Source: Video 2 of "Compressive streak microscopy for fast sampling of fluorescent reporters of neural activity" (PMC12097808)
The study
The authors build a one-photon microscope that uses a micromirror device to light chosen cells and a scanning mirror to smear each cell's light into a streak within a camera frame, and test it on simulations, fluorescent beads and living zebrafish larvae.

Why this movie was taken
It is the ordinary widefield recording, without streaking, made before cells are chosen for targeted illumination. The fish is a 6-day-old larva on the Casper (low pigment) background, paralysed with α-bungarotoxin and embedded in agarose. Neurons express nuclear-targeted GCaMP6s (elavl3:h2b-GCaMP6s; brighter when calcium rises), excited with a 470 nm LED; no stimulus is described. The paper says the imaging targeted dorsal habenula neurons. Single grayscale panel, no labels, clock or scale bar. The field is given as 800 × 600 pixels (289 × 217 µm, about 0.36 µm per pixel), apparently shown upright here. Recorded at 5 Hz for 1 min; the file has only 178 frames, so real time per frame is unsure.

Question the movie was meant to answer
Where in the field are individual neurons visible, and how does their fluorescence vary over time?

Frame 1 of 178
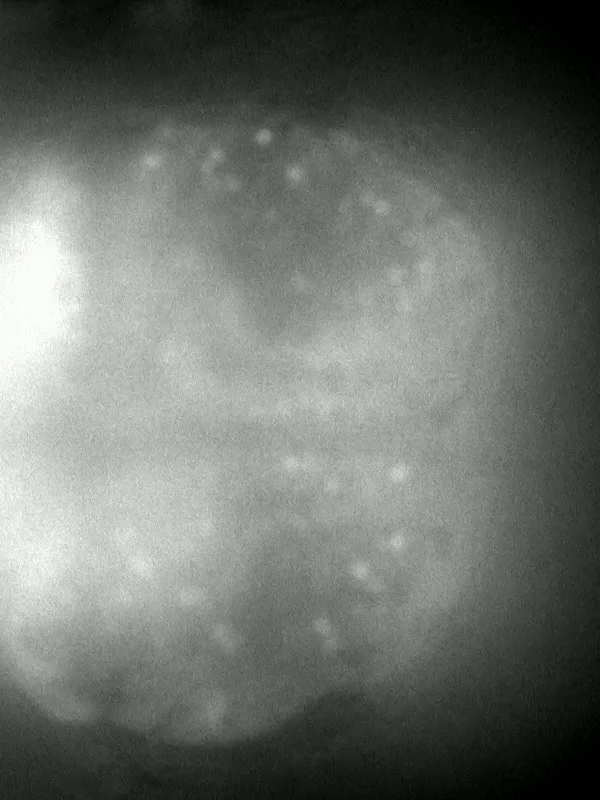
The forebrain of a living 6-day-old zebrafish larva is being watched for spontaneous neural activity. When a neuron fires, calcium enters through voltage-gated channels and some reaches the nucleus, where H2B-tethered GCaMP6s binds it and brightens. Nuclear calcium rises and clears slowly, so this reporter typically turns a burst of spikes into a transient lasting seconds, which 5 Hz sampling can follow. α-Bungarotoxin blocks acetylcholine receptors at the muscle, preventing movement while the brain keeps working.

Two rounded lobes lie on either side of a faint midline, probably the paired hemispheres. The study targeted dorsal habenula neurons, but at over 200 µm across, the pair looks large for the habenulae alone, so I would leave the exact region open. About twenty compact spots, roughly 6 µm wide and so the size of single nuclei, stand out in both lobes, mostly toward their margins. The elavl3 promoter labels most neurons, so the many unresolved nuclei, including those above and below focus, merge into a haze, strongest in the saturated mass at one end of the field.

The bright nuclei may hold raised calcium after recent firing, or simply more indicator or sharper focus. One frame cannot separate these; changes over time in individual nuclei can.

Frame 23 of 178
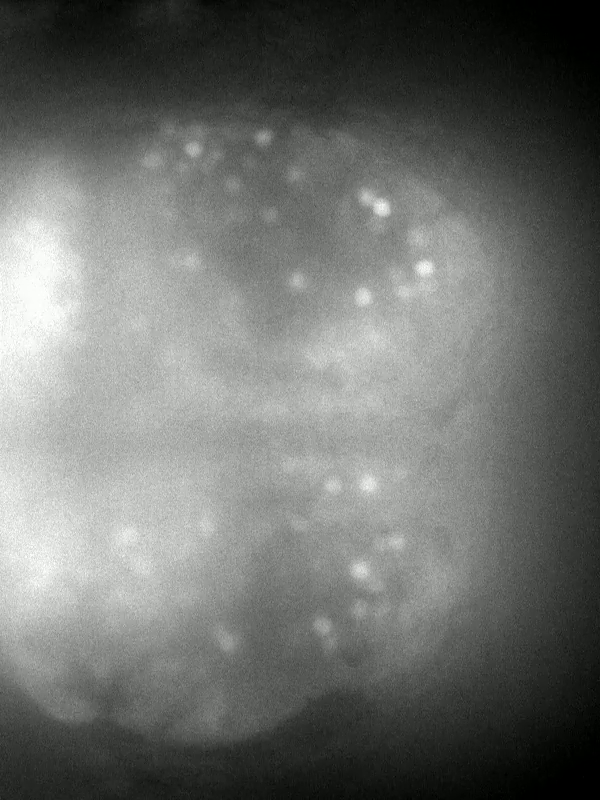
Neurons in both lobes fire in a loosely coordinated bout, after a quieter start in which the clearest change is one nucleus beside the midline losing its signal. From about frames 12–13, GCaMP6s brightens in two nuclei along the margin of one lobe, away from the saturated mass, and in one on that lobe's outer edge nearer the mass. More of the far-end cluster follows from frame 15, and by frame 19 a nucleus near the midline of the other lobe lights up.

The cells do not rise together. In one touching pair, the first nucleus brightens and begins to fade before its neighbour lights up by frames 21–23. Two of the earliest cells are already dimming by then. Such staggered changes at fixed positions, while other nuclei stay nearly steady, argue against focus drift or lamp flicker and for calcium entry in individual cells. This partly answers the opening question: some bright nuclei reported recent activity, while the steady ones may simply hold more indicator or lie in better focus.

Shared input or mutual excitation probably groups the firing. With no stimulus described, it appears spontaneous, though the LED light itself could contribute.

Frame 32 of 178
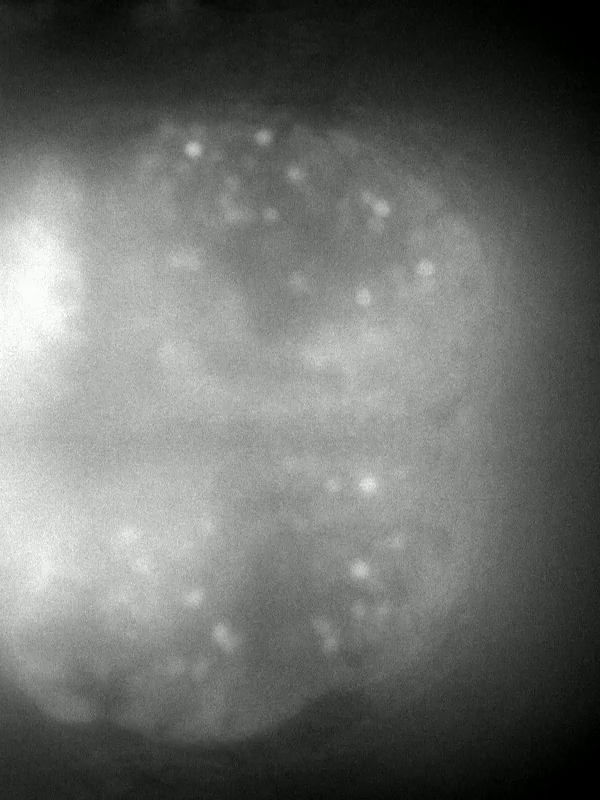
The bout is ending in the first lobe's marginal cluster while other neurons take their turn. The late-firing nucleus of the touching pair, and another bright nucleus farther along that margin, fade gradually from about frame 26, as does the blurred glow of deeper or shallower cells nearby. A third nucleus beside the pair, one of the first to light in this bout, brightens a second time by frame 25 and is dimming again by frame 32, so single cells can fire more than once within a bout.

The fading fits calcium being pumped out of the cytoplasm and draining from the nucleus once spiking slows, with GCaMP6s's slow calcium release stretching the tail. The pair's late member loses about half of its rise in six or seven frames, which is 1.2–1.4 s at 5 Hz or about 2 s if the file spans the full minute. Bleaching alone would not explain it, because other nuclei brighten meanwhile: two in the opposite lobe, nearer the saturated mass, by frames 28–29, and one on the first lobe's outer edge that keeps climbing through frames 29–32.

The bright nucleus near the midline holds its signal, probably through continued firing. Activity therefore seems to shift among small groups rather than stopping everywhere together.

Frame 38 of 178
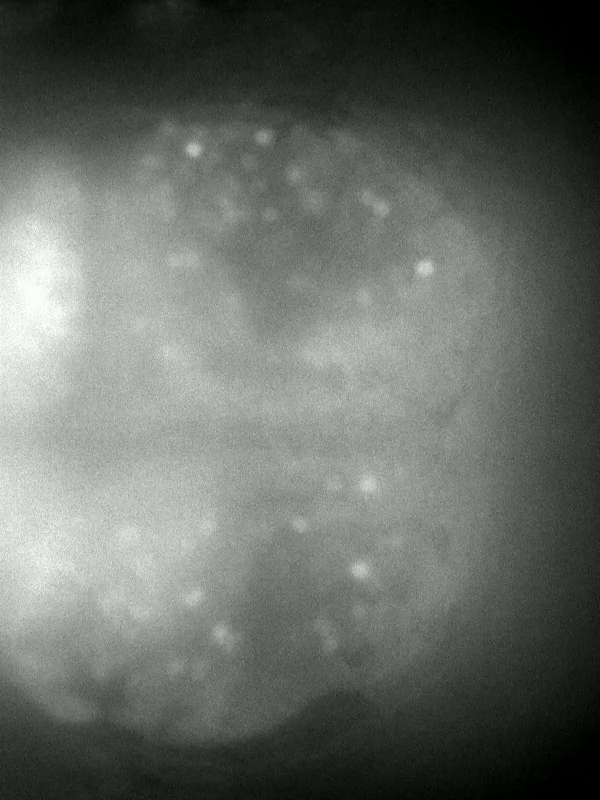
The neurons keep handing activity over. In one lobe, two nuclei about 25 µm apart change in opposite directions: the one nearer the midline fades steadily from frame 33 and is almost lost in the haze by frame 38, while the one nearer the lobe's edge holds at a moderate level, then brightens sharply from frame 36. Focus or lamp changes would be unlikely to drive such close cells in opposite directions, so calcium is probably clearing from one as renewed firing loads the other. Whether one influences the other cannot be told from this sequence; unrelated inputs would look the same.

Across the midline, a nucleus that was invisible at frame 32 lights up by about frame 34 and stays lit. The bright near-midline nucleus, which had held its signal, now dims gradually, suggesting its firing has slowed. A few blurred nuclei also brighten from about frame 36 in the outer part of the first of these lobes, probably cells slightly out of focus. Several bright nuclei elsewhere stay nearly steady.

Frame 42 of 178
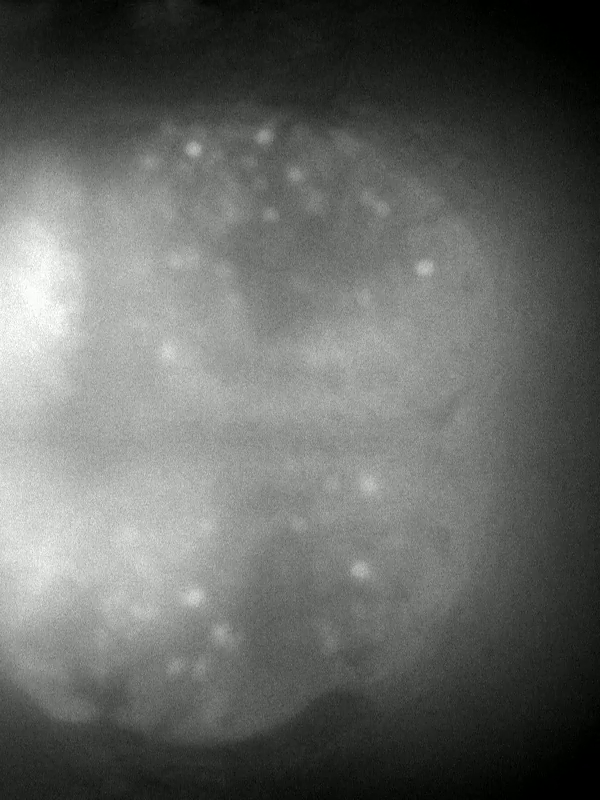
Another set of neurons becomes active as earlier ones quiet, this time in the half of both lobes nearer the saturated mass. In the lobe that held the touching pair, GCaMP6s brightens over frames 39–42 in a nucleus part-way to the midline that was only a smudge before, so calcium is probably building up during new firing. In the opposite lobe a nucleus beside the bright haze strengthens by frames 40–42, and two small ones near the outer margin become slightly clearer.

Meanwhile, in that opposite lobe, a small nucleus some 25–30 µm from the bright near-midline cell fades by frame 41, and the near-midline cell continues its slow decline. Such gradual falls, with no abrupt drop, fit calcium clearance after firing slows. The rises on both sides might share an input, but so few cells could coincide by chance. Most other bright nuclei change little.

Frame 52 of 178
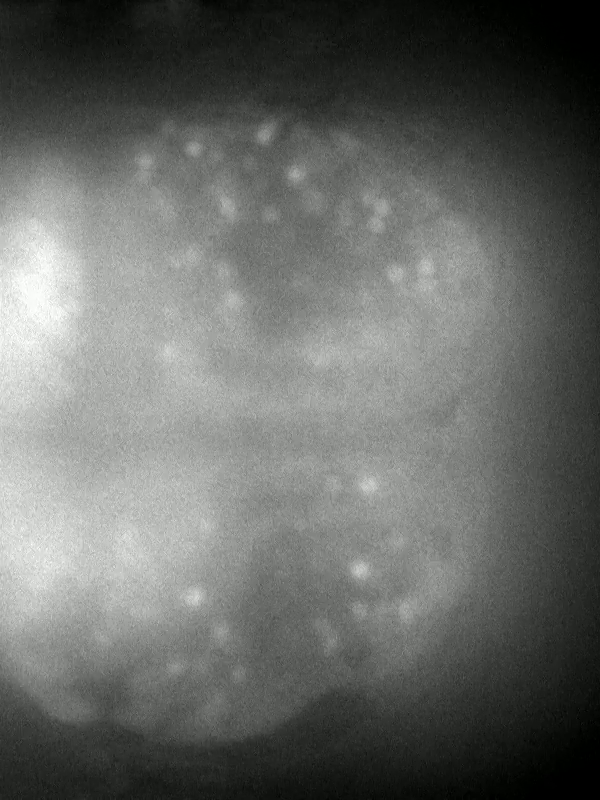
Neurons in both lobes enter a second bout, with fewer sharp nuclei than the first, mainly in the parts farthest from the saturated mass. In the lobe that held the touching pair, GCaMP6s is already rising in an inner nucleus by frame 45. By frame 47 it lights a cell pressed against the bright nucleus at the far end, another at the opposite end of that margin, and a row of nuclei across the midline. The glow at both far ends also strengthens, probably from active cells out of focus.

Two more nuclei in the first lobe switch on between frames 50 and 52, one about 11 µm from the bright nucleus, so recruitment again comes in steps. Appearing within two frames and then persisting fits rapid calcium loading during a burst. Near-synchronous onsets across the midline make shared input more likely than before, though they do not prove it.

The near-midline nucleus fades through frames 49–50, then recovers by frame 52, probably through renewed firing. The nucleus that rose at frames 39–42 in the first lobe is dimming.

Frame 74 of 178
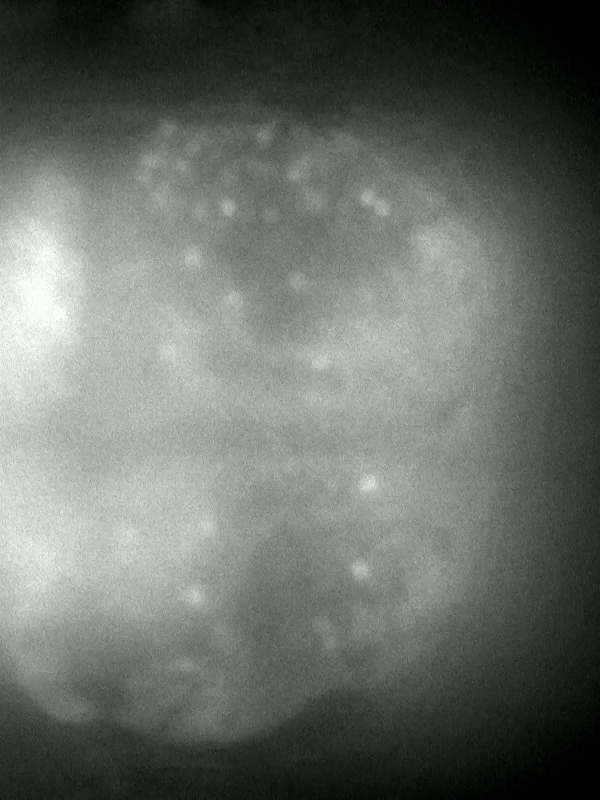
The second bout peaks by about frame 55 and then winds down, with some neurons nearer the saturated mass joining it rather than waiting for its end. At frames 52–55 the nucleus beside the touching pair reaches its strongest signal so far, several sites toward the mass brighten in both lobes, and the opposite lobe's near-midline nucleus climbs back and then stays bright, probably through sustained firing. The cell about 11 µm from the bright far-end nucleus outlasts it, fades gradually from about frame 56 and is lost by frame 74. Across the midline, the row of nuclei fades by frame 67. These staggered declines fit calcium clearing as each cell's firing slows.

From frames 63–67, GCaMP6s brightens in several first-lobe nuclei nearer the saturated mass, one in its dark centre and, more slowly, one toward the midline. The far end is not silent meanwhile: a blurred patch roughly 15 µm across lights up there over the same frames and persists, probably several neighbouring cells out of focus firing together. By frame 74 the touching pair of the first bout lights again, its first member more strongly, so that region is already being recruited.

More marginal nuclei also become distinguishable near the saturated mass; image sharpness hardly changes, so activity is a likelier reason than refocusing.

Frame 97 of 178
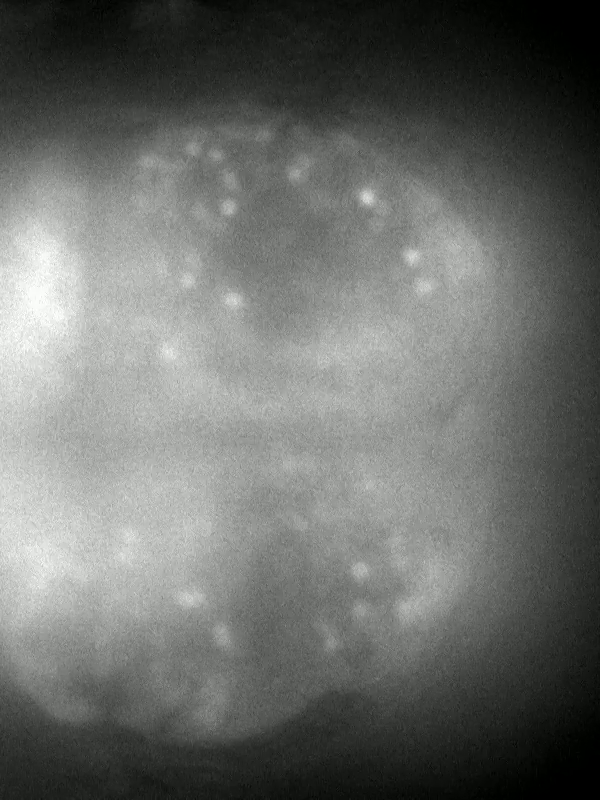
Neurons at the far ends fire in a brief minor episode, fall quiet, and then begin a third bout. In the first lobe, the first member of the touching pair peaks at frames 76–77 and a nucleus within the blurred patch stands out by frames 76–79, while the glow at both far ends rises slightly. The pair, that nucleus and the patch dim through frames 84–87. The opposite lobe's long-bright near-midline nucleus fades steadily from frame 78 and is nearly lost by frame 89, so its sustained firing has probably stopped. In the first lobe, the dark-centre nucleus and then the one toward the midline also fade.

Recruitment resumes at frames 85–89 in first-lobe nuclei around the dark centre, nearer the saturated mass, so this time these cells lead the far end. By frame 93 a far-end nucleus lights up; a neighbour about 12 µm away, faint then, is bright by frame 97 as the first dims slightly. The out-of-focus glow strengthens at both far ends by frame 93. This repeated bilateral recruitment strengthens the case for shared input, while the staggered onsets suggest cells respond with different delays.

In the touching pair, one nucleus brightens sharply by frame 97 while its neighbour dims, so even adjacent cells remain independently active.

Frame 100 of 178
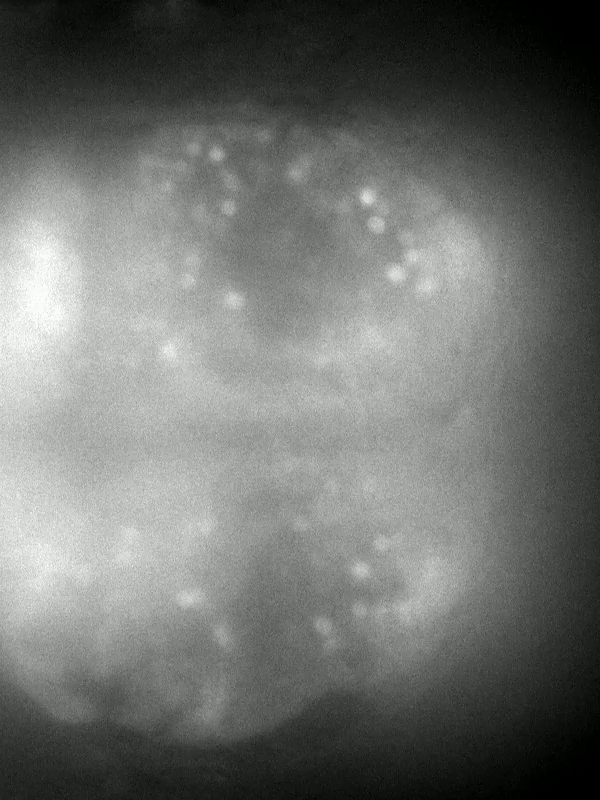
The third bout is spreading to more neurons at the far ends of both lobes. In the first lobe, a nucleus about 11 µm from the brightest marginal one brightens stepwise from frame 97 to 100. Another, beside the pair recruited earlier in this bout, is invisible at frame 98, faint at 99 and bright by 100. The steeper rise probably reflects a stronger or more tightly packed burst. The earlier-firing member of that pair keeps dimming, consistent with calcium clearing as its neighbours load.

Across the midline, one far-end nucleus emerges by frames 99–100, and another nearer the outer margin brightens as the cell touching it fades. A small nucleus in the first lobe, toward the saturated mass, also strengthens.

These recruits lie near active cells, so local connections or input shared by neighbours could explain the grouping. In habenula, nearby neurons are known to show correlated spontaneous activity, but that does not identify this region. The dark centre of the first lobe may be nucleus-poor neuropil, which this nuclear reporter would leave dim.

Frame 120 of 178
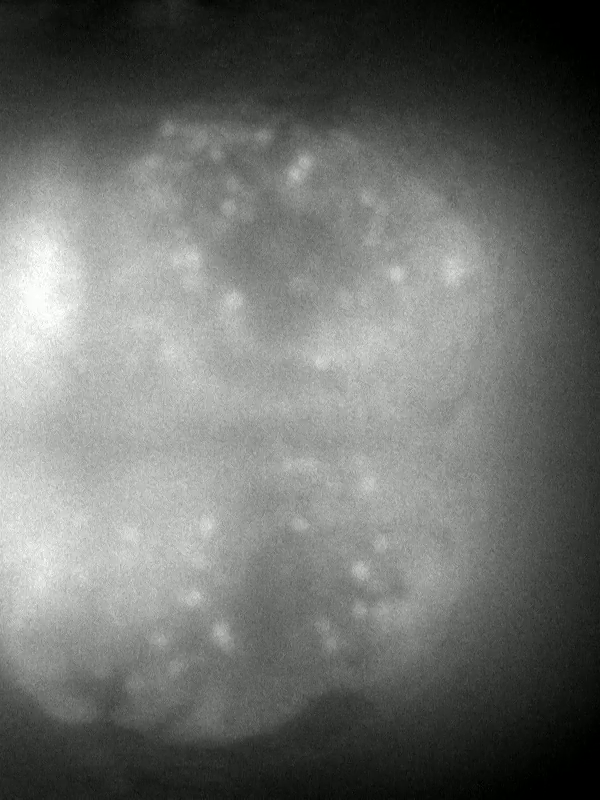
The third bout peaks and then subsides at the far ends of both lobes. One marginal first-lobe nucleus flares to the strongest signal of the interval by frame 103, holds to about frame 107, then decays to moderate brightness by frame 120, as expected if a strong burst loaded calcium quickly and clearance was slower. As it flares, three or four nuclei between it and the touching pair light up one after another by frames 101–106, then fade by about 115. Across the midline, a glow some 30 µm across intensifies by frame 103 and loses more than half of its rise by frame 117. A sharp nucleus beside it stays nearly steady, so this is probably a group of out-of-focus neurons firing together. Another neighbouring nucleus brightens with the glow but outlasts it, dimming only by frame 120.

Activity then moves elsewhere. From frames 113–117, GCaMP6s brightens in two adjoining nuclei on the first lobe's outer margin and in one nearer the saturated mass, followed by a patch at the far end. In the opposite lobe, near-midline nuclei emerge by frames 113–120. Slight refocusing could contribute to the extra marginal nuclei, but the simultaneous fading elsewhere favours changing activity.

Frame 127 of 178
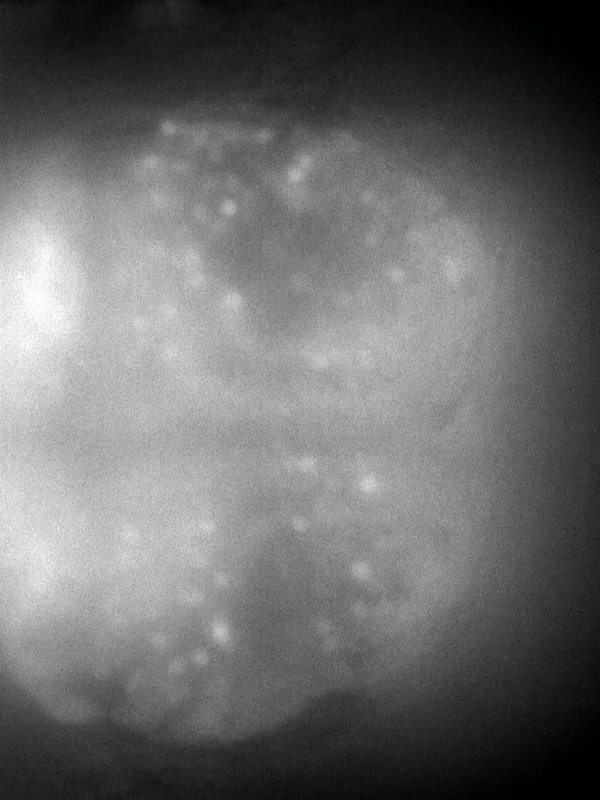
Neurons at the far ends of both lobes, away from the saturated mass, continue to quiet, while cells on the other side of each dark centre become active. In the first lobe, a broad glow beside the midline fades steadily, along with the far-end patch and a sharp nucleus near it. This suggests that out-of-focus and in-focus cells are clearing calcium together.

Across the midline, one near-midline nucleus strengthens by frame 122 and stays bright, while another about 20 µm away fades over the same frames. Such opposite changes argue for separate firing histories rather than a field-wide loss of light.

By frames 125–126, GCaMP6s brightens in a first-lobe nucleus beside the dark centre, and two small opposite-lobe nuclei emerge on the side nearer the saturated mass. Two faint nuclei there in the first lobe also become clearer, though lower background haze may help reveal them. Activity thus shifts away from the far ends again, but cells beside the dark centre lit before the third bout as well as after it, so whether the fading cells influence the new ones is unknown.

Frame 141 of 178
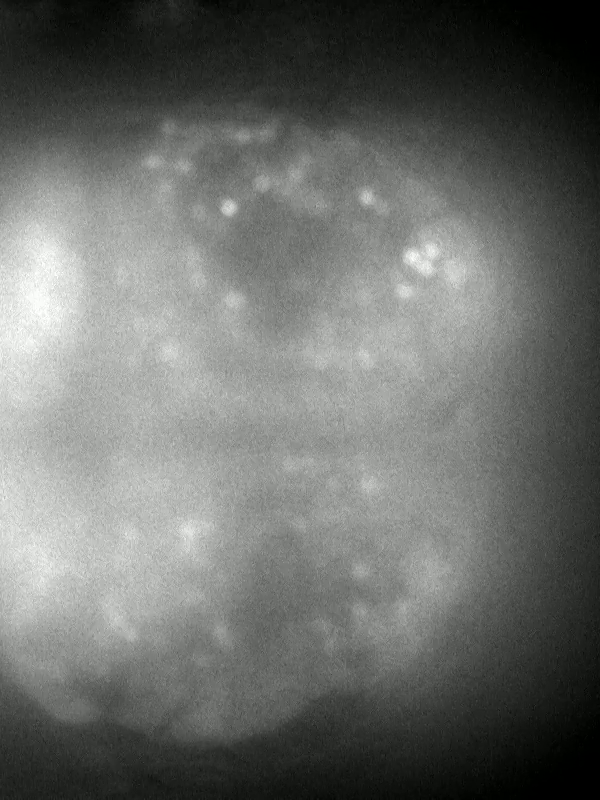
Neurons at the far end of the first lobe begin a fourth bout, the most compact recruitment so far. After the far-end glow sinks through frames 129–134, one nucleus brightens at frames 133–134. GCaMP6s then lights a second about 11 µm away by 136, its touching neighbour by 139 and a third in the same knot by 140–141. At about 6–8 µm spacing, the knot's cells are probably adjoining cell bodies. Axonal conduction over such distances takes milliseconds, so the stepwise onsets more likely reflect cells reaching burst firing at different times under shared drive or local excitation.

The bout also reaches a nucleus nearer the outer margin by frame 139, and blurred glow rises at both far ends by 139–141.

In the opposite lobe, two sites nearer the saturated mass had already brightened by frames 134–136, while several nuclei bordering its dark centre fade and the near-midline cell dims. Counting the minor episode at frame 74, far-end activity has now started at gaps of about 33, 28, 16 and 43 frames, too uneven to suggest a rhythm.

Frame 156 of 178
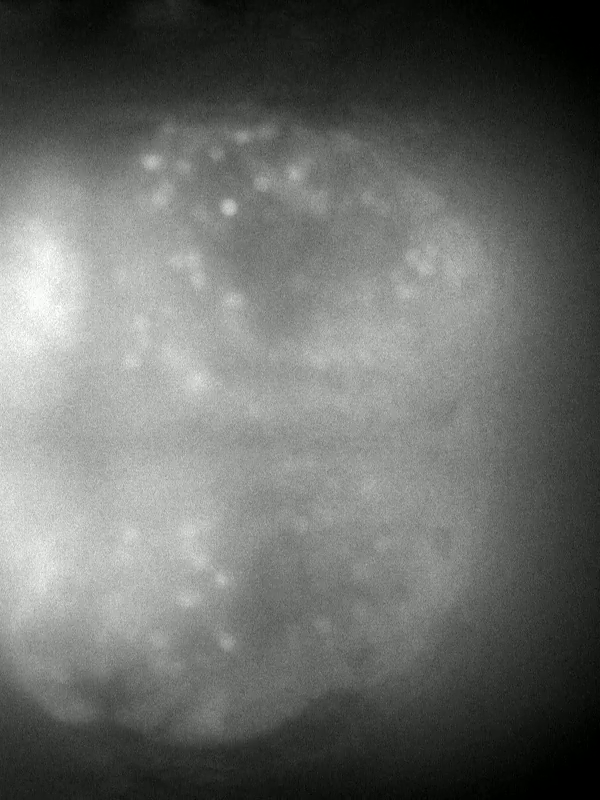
Neurons in the fourth bout quiet over about fifteen frames, while another set lights up nearer the saturated mass in both lobes. The knot's three touching nuclei peak at frames 139–143 in the order they lit, fall to half by about 148–150 and are faint by 156. Their onsets were only about three frames apart, so slow calcium clearance would make the declines overlap whether or not a common drive ended. The outer-margin nucleus declines over the same frames, half lost by about 149. The cell about 11 µm from the knot that started the bout dims to frame 147, then rebrightens by 151, so drive did not stop everywhere at once.

The new recruitment overlaps this decay. In the first lobe, GCaMP6s brightens by frames 146–149 in a nucleus toward the midline, then by 149–151 in one on the outer margin and a small group beside the dark centre. Across the midline, several nuclei bordering the dark centre emerge by 149, while most far-end and near-midline cells fade and one far-end cell lights. About a dozen sites on the two sides rise between frames 144 and 150, which suggests shared input here too.

A tilt or focus shift could mimic this exchange, but one dark-centre nucleus stays sharp and steady, and some cells among the new recruits dim. Similar cells also lit during the second bout and before the third, so a relay from the far ends is possible but not shown.

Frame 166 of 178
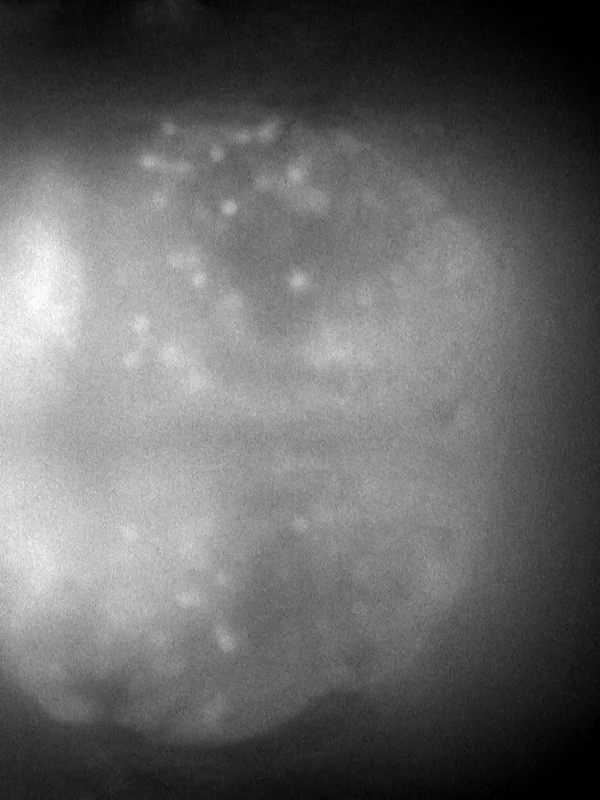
A neuron within the first lobe's dark centre now fires strongly while the remnants of the fourth bout die away. GCaMP6s shows it faintly at frames 158–161, rises sharply by 163 and remains high at 166, as if weak firing built into a burst. The dark region may still be largely neuropil, but this cell lies within, above or below it.

The far-end knot clears into the haze by frames 163–166. A nucleus between it and the dark centre emerges at frame 158 but fades by 164–166, so recruitment there is brief. Nearer the saturated mass, one first-lobe nucleus strengthens from frame 161, while two of its midline-side neighbours dim. In the opposite lobe, several nuclei bordering the dark centre also fade.

A slight focus change may soften some cells, but would not readily explain these mixed changes. Blurred glow strengthens between the first lobe's dark centre and the midline, probably from out-of-focus neurons; the far ends have not clearly begun another bout.

